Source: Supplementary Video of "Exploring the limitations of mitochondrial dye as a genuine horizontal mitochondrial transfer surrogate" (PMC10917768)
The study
The authors ask how well mitochondrial dyes report the movement of mitochondria between cells. They co-culture dye-labelled donor cells with separately labelled recipient cells and follow the dye signal, mostly by flow cytometry and confocal imaging.

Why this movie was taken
It accompanies experiments on whether donor and recipient cells need to be in direct contact. Both populations are iBMDM cells (immortalized mouse bone marrow-derived cells), mixed in one dish. Donors were stained with Mitotracker Red (red), a dye that accumulates according to membrane potential; recipients were stained with CFSE, a general cell label (shown in blue). Donor and recipient cells were washed five times after staining. The colours appear over a greyscale image of the cells. Recording on a Cell Discovery 7 microscope began at the start of co-culture. There is one panel; the red and blue boxes were drawn by the authors to mark two regions for comparison. Frame interval, total duration and scale are not given. Some cells look grey without clear colour; the paper does not explain them.

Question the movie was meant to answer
Does the red signal in recipient cells change during co-culture, and does this relate to contact with donor cells?

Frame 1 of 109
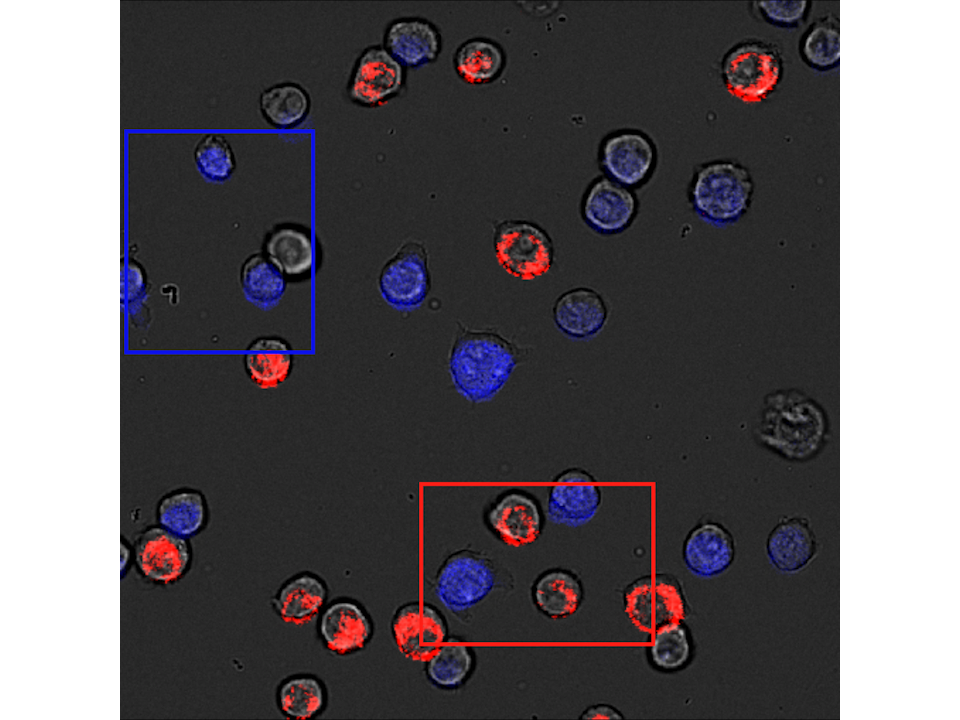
Two populations of mouse macrophage-lineage cells have just been mixed, and their labels are still separate. In donors, the membrane potential across the inner mitochondrial membrane draws in the cationic MitoTracker Red; the signal forms clumped crescents and rings around a dark centre, probably the nucleus, as expected for a mitochondrial network packed into a rounded cell. In recipients, CFSE fills most of the cell body, consistent with its known covalent binding to proteins throughout the cell. Recipients have polarized mitochondria too, so they could take up any free dye.

That is what the experiment probes. MitoTracker signal could reach recipients inside whole mitochondria, through nanotubes, vesicles or engulfed fragments, or as dye that leaks from donors and is recaptured. Transfer needing contact should favour touching recipients, whereas leaked dye could also reach isolated ones.

No recipient shows clear MitoTracker signal yet, even where it touches a donor, although faint signal could fall below the display threshold. Most cells are round, probably freshly plated, while a few recipients extend thin ruffled margins. One boxed region mixes donors closely with recipients; the other holds CFSE-labelled recipients and an unlabelled-looking cell, with a donor only at its border.

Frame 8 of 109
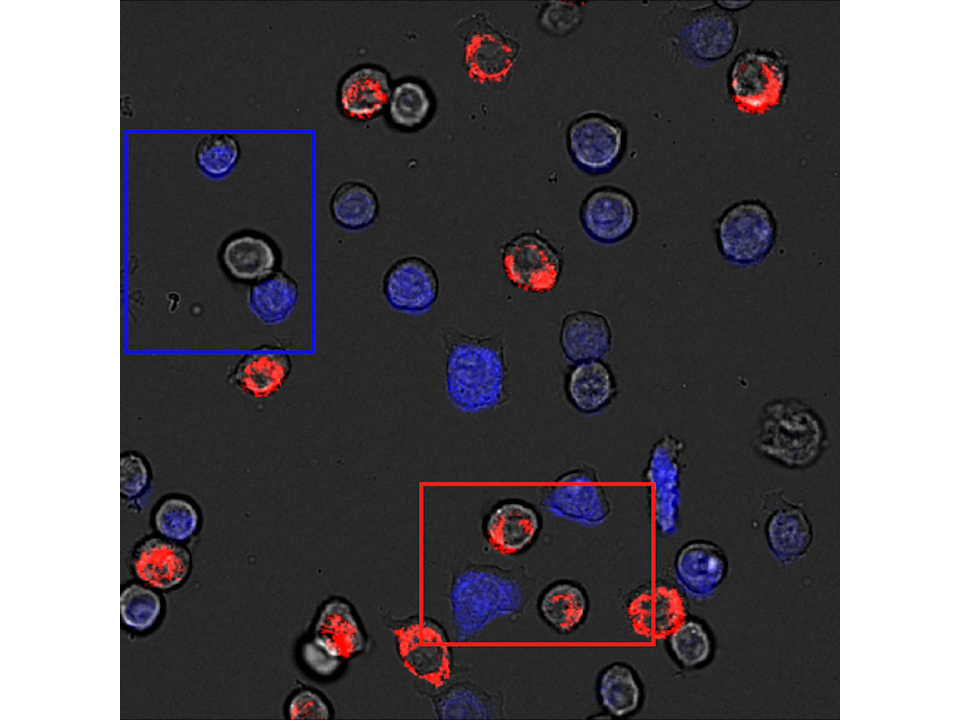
The cells are settling and starting to crawl, while MitoTracker stays confined to the donors. The recipient between the donors in the boxed mixed region flattens from a compact body into a broad polygon with a thin, shifting margin, probably driven by actin-based protrusion and new adhesion. A donor at that region's corner and another near the top also spread, and their mitochondria open into a clearer ring around the probable nucleus.

Contact alone has not yet produced visible transfer: the donor–recipient pair at the lower left remains together throughout, yet that recipient gains no clear MitoTracker signal. Isolated recipients also stay negative, so leaked dye has not visibly accumulated in them either.

The grey cells need not be unstained. The top donor's neighbour loses visible CFSE as it rounds up, and the grey cell beside the mixed region shows faint CFSE at times; height relative to the focal plane probably contributes.

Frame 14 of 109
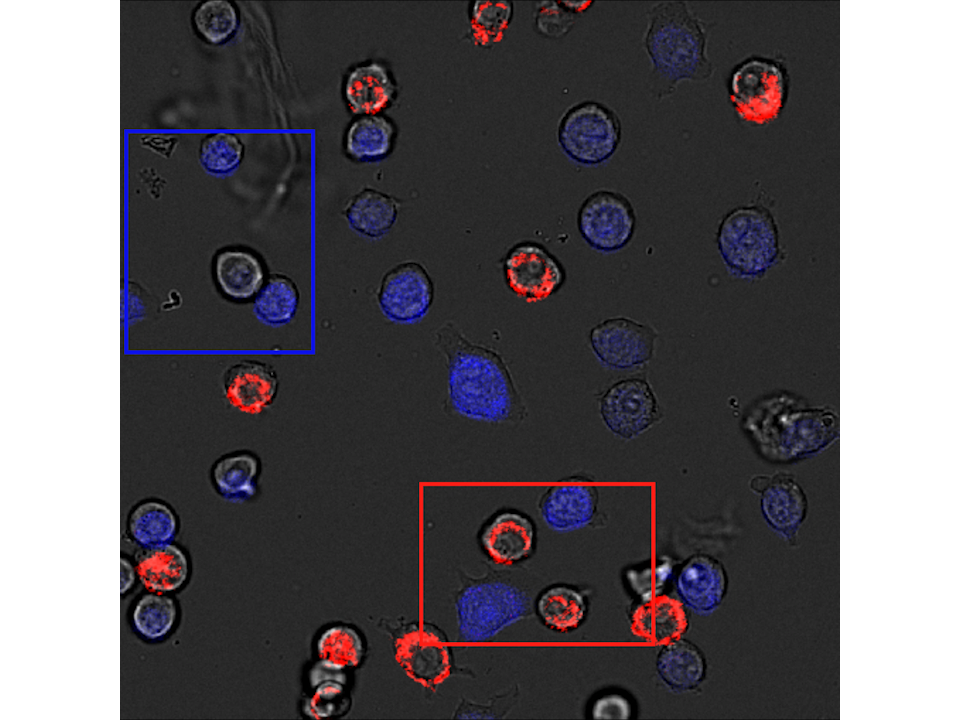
Contact between donors and recipients increases, and the first faint MitoTracker specks begin to appear in recipients. In the mixed region, the flattened recipient extends its edge toward the neighbouring donor, appears to touch it, then draws back slightly; over frames 9–14 it and the recipient above it gain a few specks just above the detection limit. Near donors, within about half a cell diameter of their mitochondria, specks cover roughly 1% of the CFSE-labelled area, against about 0.1% two to three diameters away. This fits uptake close to donors, by contact or from dye released locally. The lower-left donor stays pressed between two recipients without clearly marking either, so contact alone has not yet been enough there. The signal in the lowest cell of the cluster near the bottom probably belongs to a donor that moved in from the dish edge.

The long recipient beside the mixed region curls, shortens and lifts into a bright, out-of-focus body that ends up against a donor. It has probably lost adhesion; contraction or early death could both explain this.

Several grey cells now show CFSE, including the top donor's neighbour and the cell below the donor at the mixed region's edge. This strengthens the idea that many grey cells are recipients whose signal depends partly on focal height, since dye cannot plausibly be regained this way.

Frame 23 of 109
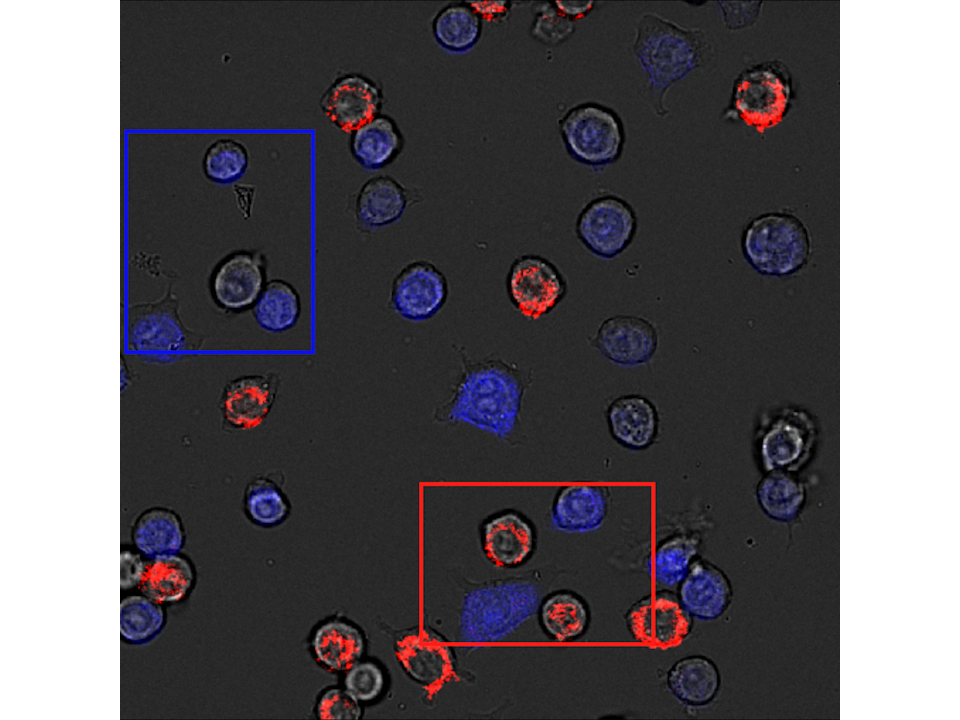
Faint MitoTracker specks now persist in several recipients close to donors. In the mixed region, the flattened recipient, against or very near the donor beside it, and the recipient above it both keep a few. In the lower-left cluster the upper recipient shows them at frames 17–19 mainly along the side that touches its donor, then also on its far side. The recipient below the corner donor acquires some by about frame 16, just before the two separate. The lower recipient of that cluster and the one under the top donor stay nearly negative despite contact, and recipients two to three cell diameters from donors carry about a tenth of the near-donor label. Uptake is therefore favoured next to donors, which suits contact, local vesicles or a local cloud of leaked dye.

The donors are reorganizing their own mitochondria. The donor at the mixed region's corner extends a process, and MitoTracker-labelled mitochondria enter it, probably carried along microtubules. The top donor's signal thins into a more open ring as the cell broadens, which fits spreading but could also include some dye loss.

The lifted recipient beside the mixed region rounds into a bright sphere, then spreads again with strong CFSE against the neighbouring donor and recipient. This makes the early death suggested earlier less likely; it probably detached temporarily and re-adhered.

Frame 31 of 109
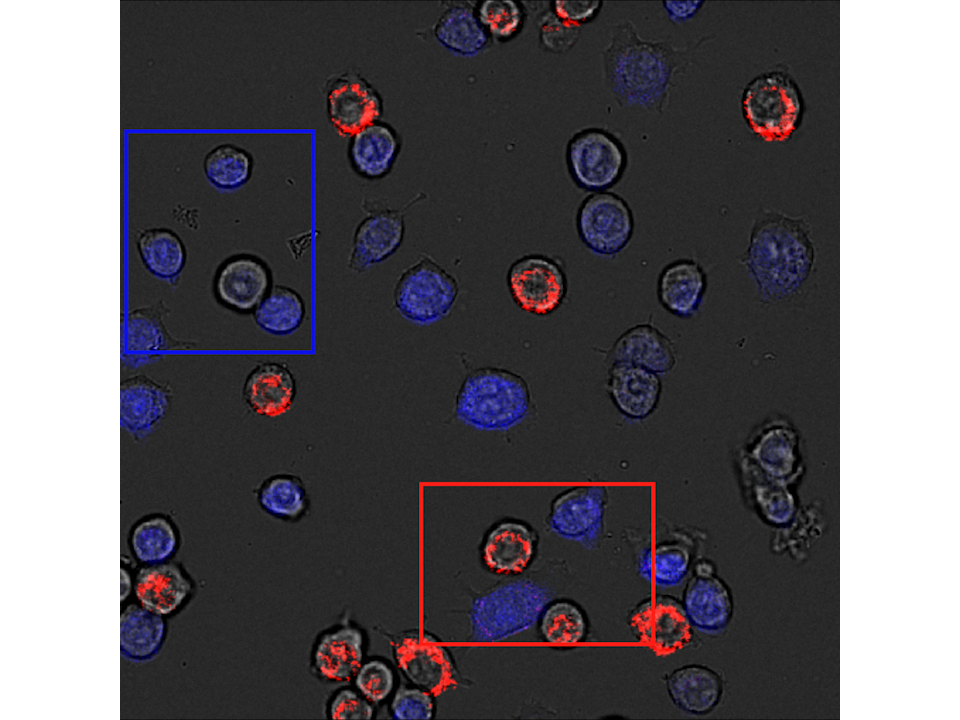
MitoTracker label grows in the recipients that already carried it: the flattened mixed-region recipient holds about three times as many specks in frames 24–31 as in the preceding interval, while it stays beside its donor. The specks are far weaker than any donor network and scattered around the probable nucleus rather than threadlike, so they fit leaked dye caught by the recipient's own polarized mitochondria as well as small transferred fragments. The CFSE-labelled cell below this region also keeps faint specks. It touches no donor now, but was pressed against the corner donor until about frame 16, so it does not argue against contact. A better case is the isolated recipient near the middle of the field, beside the central donor but about two cell diameters from it and never seen touching one, which gains a few faint specks too. Recipients in the donor-poor box remain close to the detection limit, including one that settles there from above the focal plane.

The small grey cell between the bottom donors shows MitoTracker, loses it, then shows it again. It is probably a donor moving through focus, so grey cells likely include both populations, not mainly recipients as suggested earlier.

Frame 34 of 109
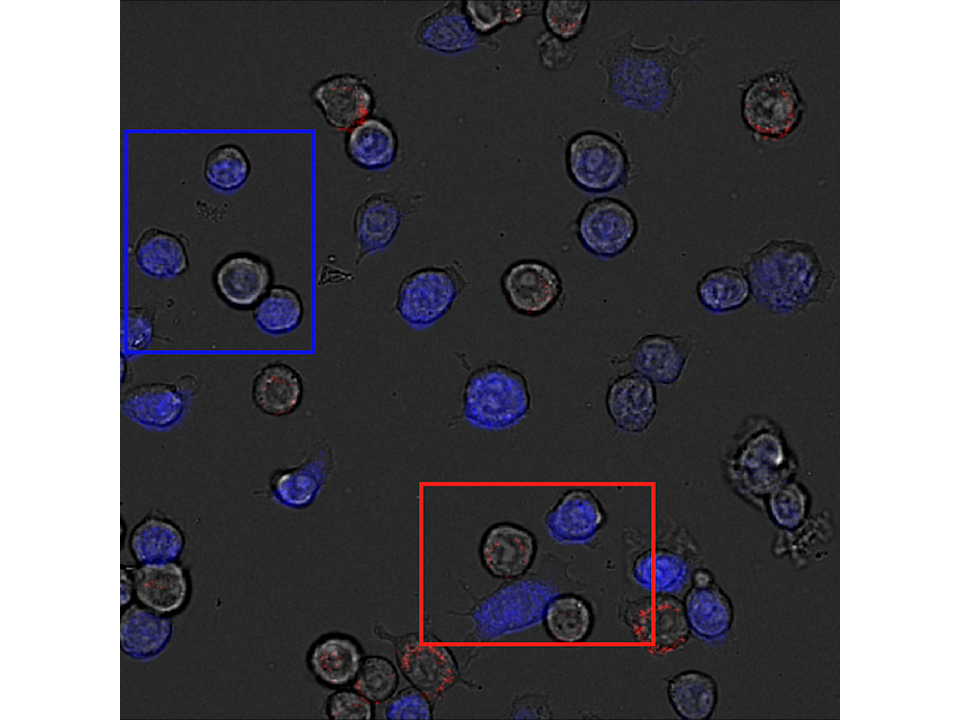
Every donor loses most of its visible MitoTracker signal in one step right after the previous frame, then dims slightly further. Unlinked cells are unlikely to depolarize or leak dye in such unison; bleaching or dye efflux would normally be gradual, and CFSE and cell outlines hold steady. A change in red-channel exposure or display is therefore the likelier cause, although a sudden culture-wide loss of membrane potential cannot be excluded. The donors show no blebbing or collapse, and the top donor still changes shape.

What remains sits where the mitochondria were. The top donor keeps its strongest signal beside the recipient it touches, with no clear spread into that recipient.

The faint specks in recipients vanish in the same frame as the donors dim, in the mixed region and everywhere else. Signal so close to the detection limit would be the first to go if sensitivity fell, so this loss says nothing about whether the recipients have lost their label. Its synchrony with the donors does suggest that the specks came through the MitoTracker channel rather than from CFSE, which stays bright.

Recipients remain motile: the isolated one above the lower-left cluster extends a CFSE-filled lobe, and a small one moves against its large, spread neighbour.

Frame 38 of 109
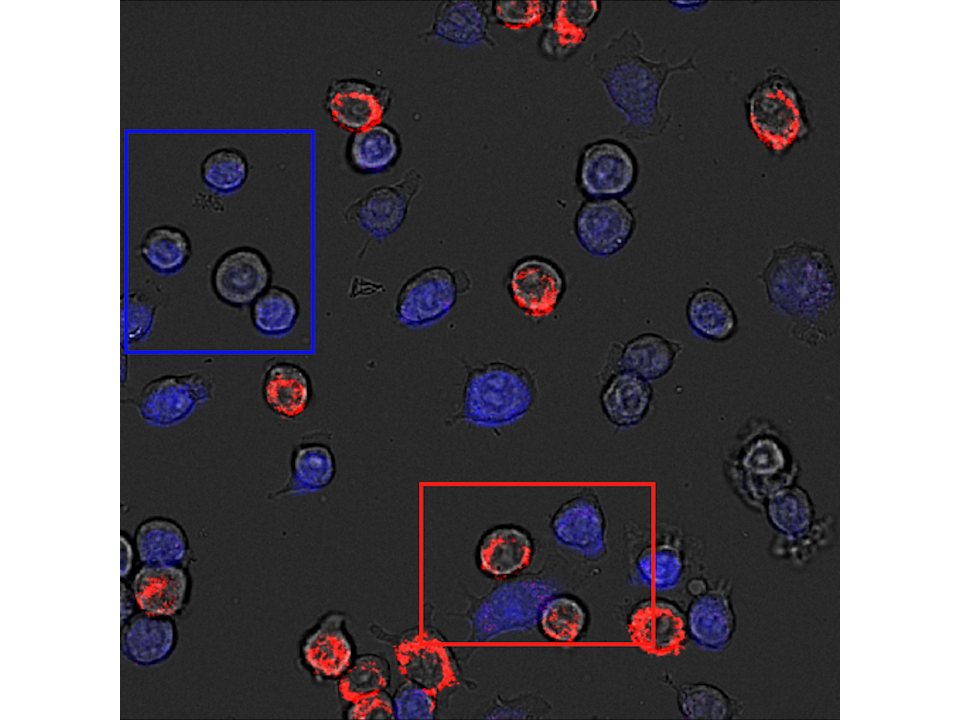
The donors' mitochondria have not lost their potential. MitoTracker returns in every donor in a single step at the current frame, in the same perinuclear rings and clumps and at about the earlier strength. Depolarized cells would hardly recover and recapture dye in unison, so the earlier dimming was almost certainly a change in detection.

With sensitivity restored, specks reappear at once in the flattened mixed-region recipient and the recipient above it. They are clearly more numerous than before the dimming, and so are those in the isolated recipient beside the central donor. Uptake may have continued unseen, but a rise that coincides with a detection change may be partly instrumental. The large spread recipient near the dish-side edge also carries specks without touching a donor, which fits leaked dye captured by its own polarized mitochondria. CFSE bleed-through is unlikely, since several brighter CFSE cells lack specks and CFSE stayed bright while the specks were gone; autofluorescence remains possible. Donor-poor-box recipients stay close to the detection limit.

The isolated recipient above the lower-left cluster moves its body into its earlier lobe, trailing a thin tail, then rounds up. The small recipient separates from its spread neighbour.

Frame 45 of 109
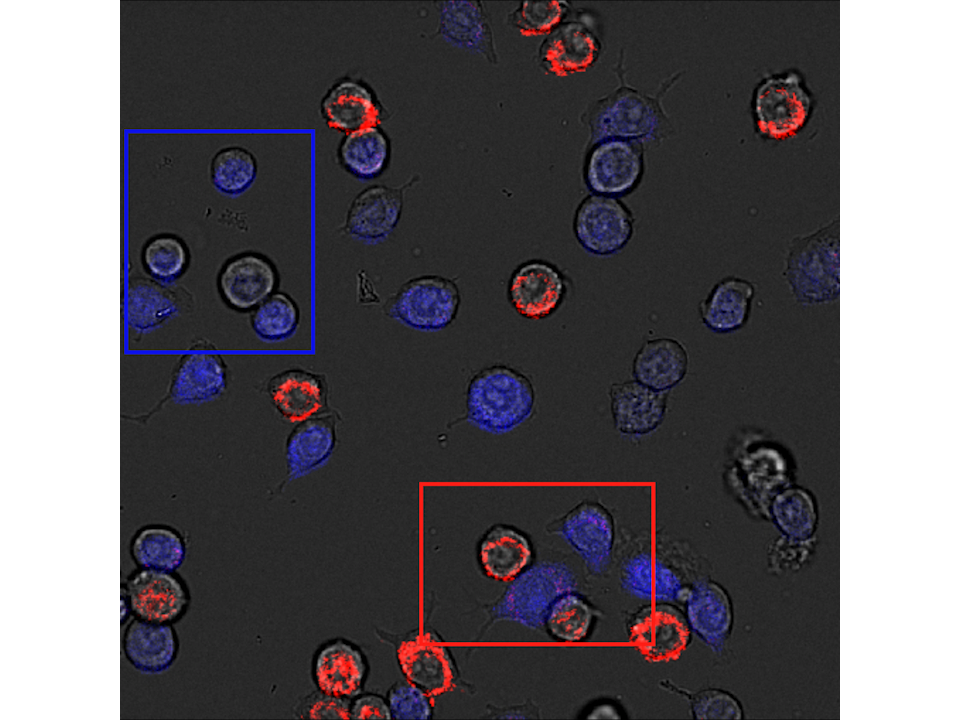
Faint MitoTracker signal now persists from frame to frame in several recipients, so uptake looks credible. The flattened mixed-region recipient keeps its specks, which form an arc around the probable nucleus, and the recipient above it shows them along one side with no donor visibly touching it. In the lower-left cluster, the upper recipient holds a small patch of specks on its flank, while the lower one, pressed against the same donor, remains essentially negative. Contact therefore does not guarantee signal. Nor does it seem necessary, since the isolated recipient beside the central donor keeps specks with no donor touching it. Leaked dye recaptured by polarized mitochondria fits this, but small vesicles, earlier unseen contacts or autofluorescence could contribute. Donors keep far brighter networks. In the donor-poor box, the top isolated recipient holds at most a few specks near the detection limit.

The isolated recipient above that cluster crawls to the nearby donor, trailing a thin tail. A thin margin, probably an actin-driven protrusion, appears between them before they touch near the end. This recipient has at most a few specks so far, making it a useful test of new contact.

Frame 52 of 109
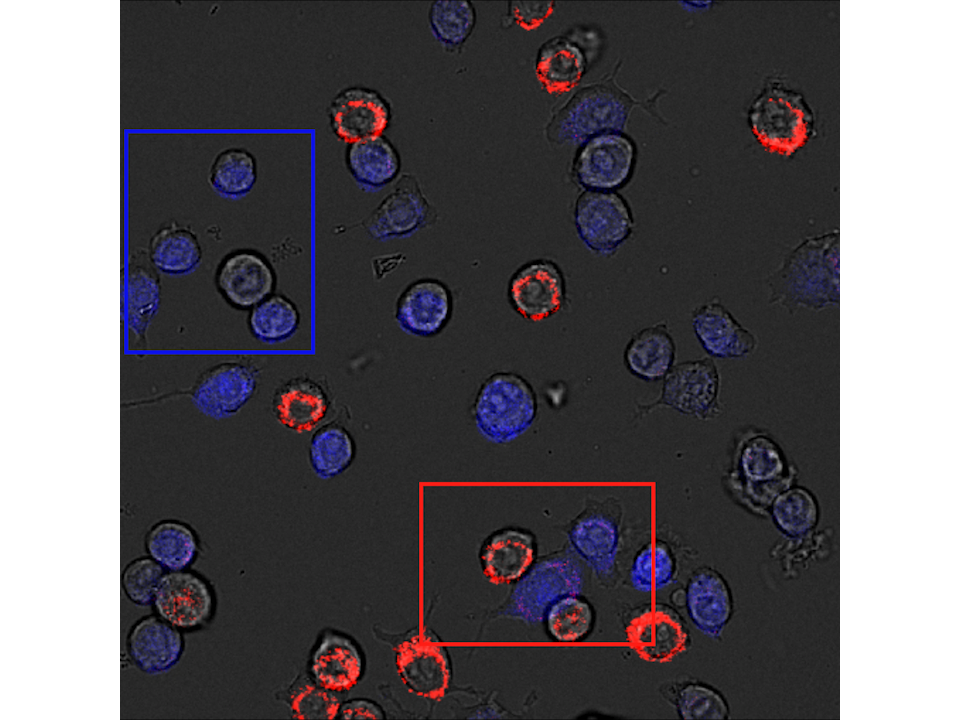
The new contact test gives no visible transfer. The recipient that reached the donor above the lower-left cluster draws its body away while a thin, clear process, probably an actin-rich protrusion, spans most of the gap. It then rounds up close to the donor again. Neither process nor recipient shows clear MitoTracker signal, so brief contact without detectable uptake is repeated here. The frames do not show which cell made the process. A second tailed recipient crawls toward this donor but has not clearly touched it.

In the lower-left cluster, another recipient moves in beside the donor with little signal, while the upper one keeps its flank specks. The flattened mixed-region recipient also keeps its specks, at a level that no longer rises; its upper neighbour's are slightly fainter.

In the donor-poor box, the top isolated recipient, more than two cell diameters from any donor and never seen touching one, now shows faint specks that recur through frames 46–52. They are about a quarter as abundant as in the flattened recipient. Label reaching such a cell is hard to explain by contact and favours dye or vesicles carried through the medium. A grey cell in the same box shows stronger CFSE as its shape and focus change, but no MitoTracker.

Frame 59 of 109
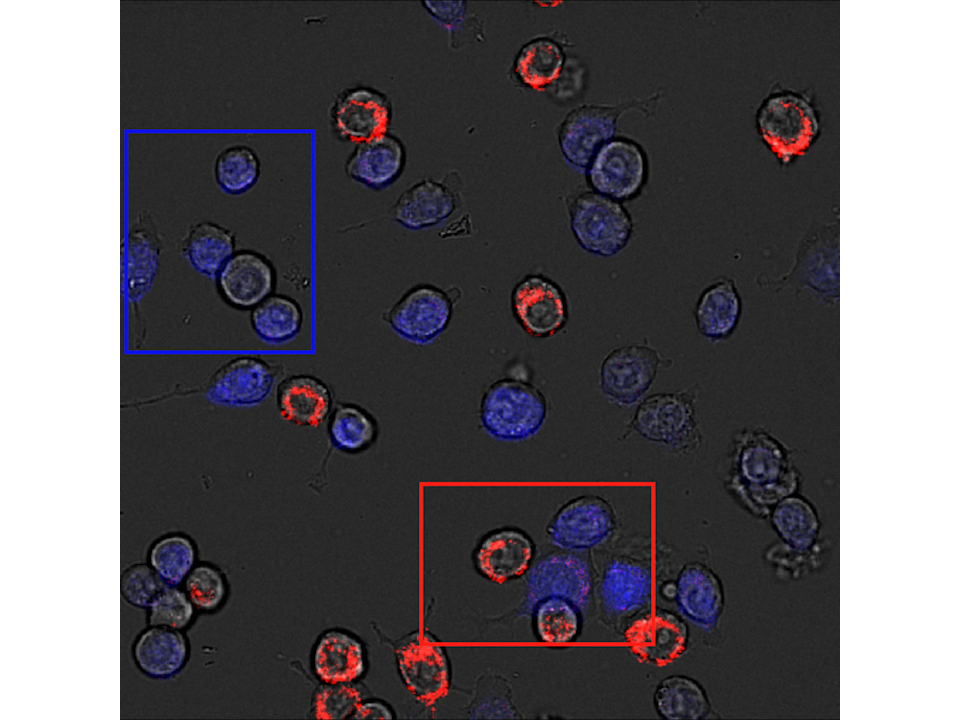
A donor in the lower-left cluster appears to divide. Its large round body, with MitoTracker-labelled mitochondria scattered instead of ringed as expected in mitosis, is replaced between frames 55 and 57 by two smaller adjoining cells. Only one keeps obvious MitoTracker signal; the other looks mostly grey. Focal height may explain this, but unequal inheritance of labelled mitochondria is possible. Division could therefore dilute donor label and create some grey cells without any transfer.

In the mixed region, the flattened recipient keeps its specks, now clearest as an arc along the side away from the large donor. A small donor touches or overlaps it below, so contact could contribute, but leaked dye caught by its own mitochondria fits equally well. Its upper neighbour rounds up and its specks fade. The strongly CFSE-positive recipient that had lifted and re-adhered spreads beside the corner donor and carries a few specks too.

The recipient that tested new contact touches its donor again, then pulls away trailing a process, still without clear signal, while the tailed recipient now nearly touches that donor. In the donor-poor box the top isolated recipient keeps its faint specks and the one at the lower corner gains a few without touching a donor. A third recipient there moves against the grey cell and stays negative.

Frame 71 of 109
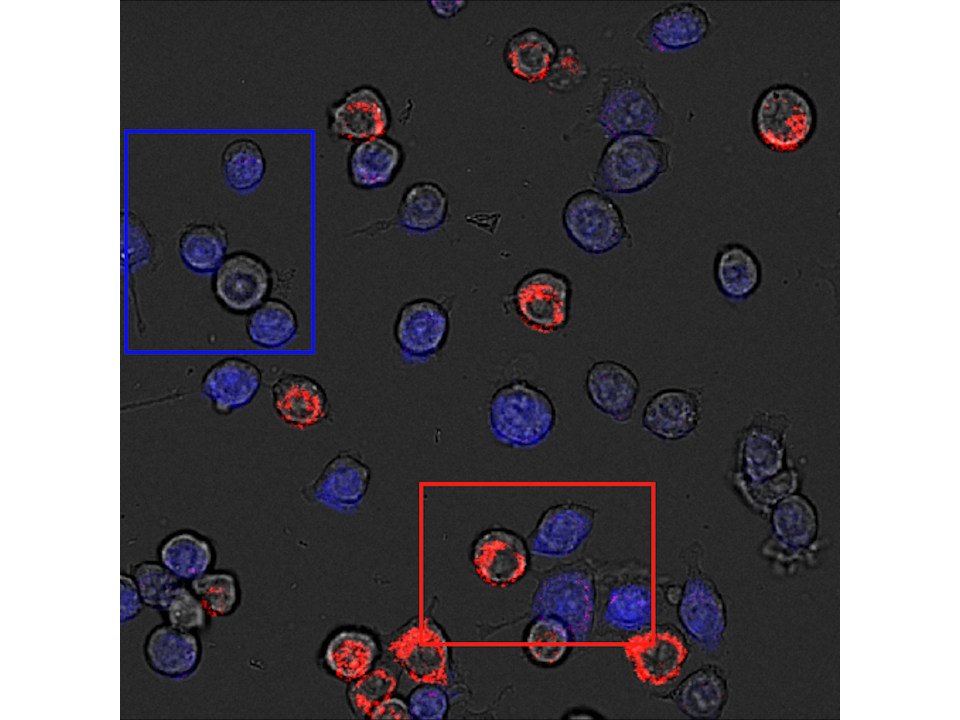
Faint MitoTracker signal is now widespread among recipients, with and without current donor contact. Specks are plain in the recipient under the top donor, on the side away from that donor by the end, and in the uppermost cell of the recipient trio to its right, which touches no donor. A recipient entering from the top edge arrives already speckled. In the donor-poor box, the top isolated recipient keeps the specks it has carried since about frame 46, and the lower-corner one holds fewer. This favours dye captured by polarized mitochondria from the medium, although vesicles, earlier contacts or autofluorescence remain possible. Recipients near donors are still the more heavily labelled, so proximity matters.

The flattened mixed-region recipient keeps its arc of specks while the small donor overlapping it loses visible MitoTracker, then regains some, probably through focal shifts. The contact-test recipient slides past its donor and crawls away with no more than a few faint specks.

Beside the uppermost donor, a granular, CFSE-negative body comes into focus carrying MitoTracker; it may be a damaged donor or fragment, and thus a possible source of particulate label.

In the lower-left cluster, the grey presumed daughter briefly shows MitoTracker, so focal height explains its earlier greyness better than unequal inheritance.

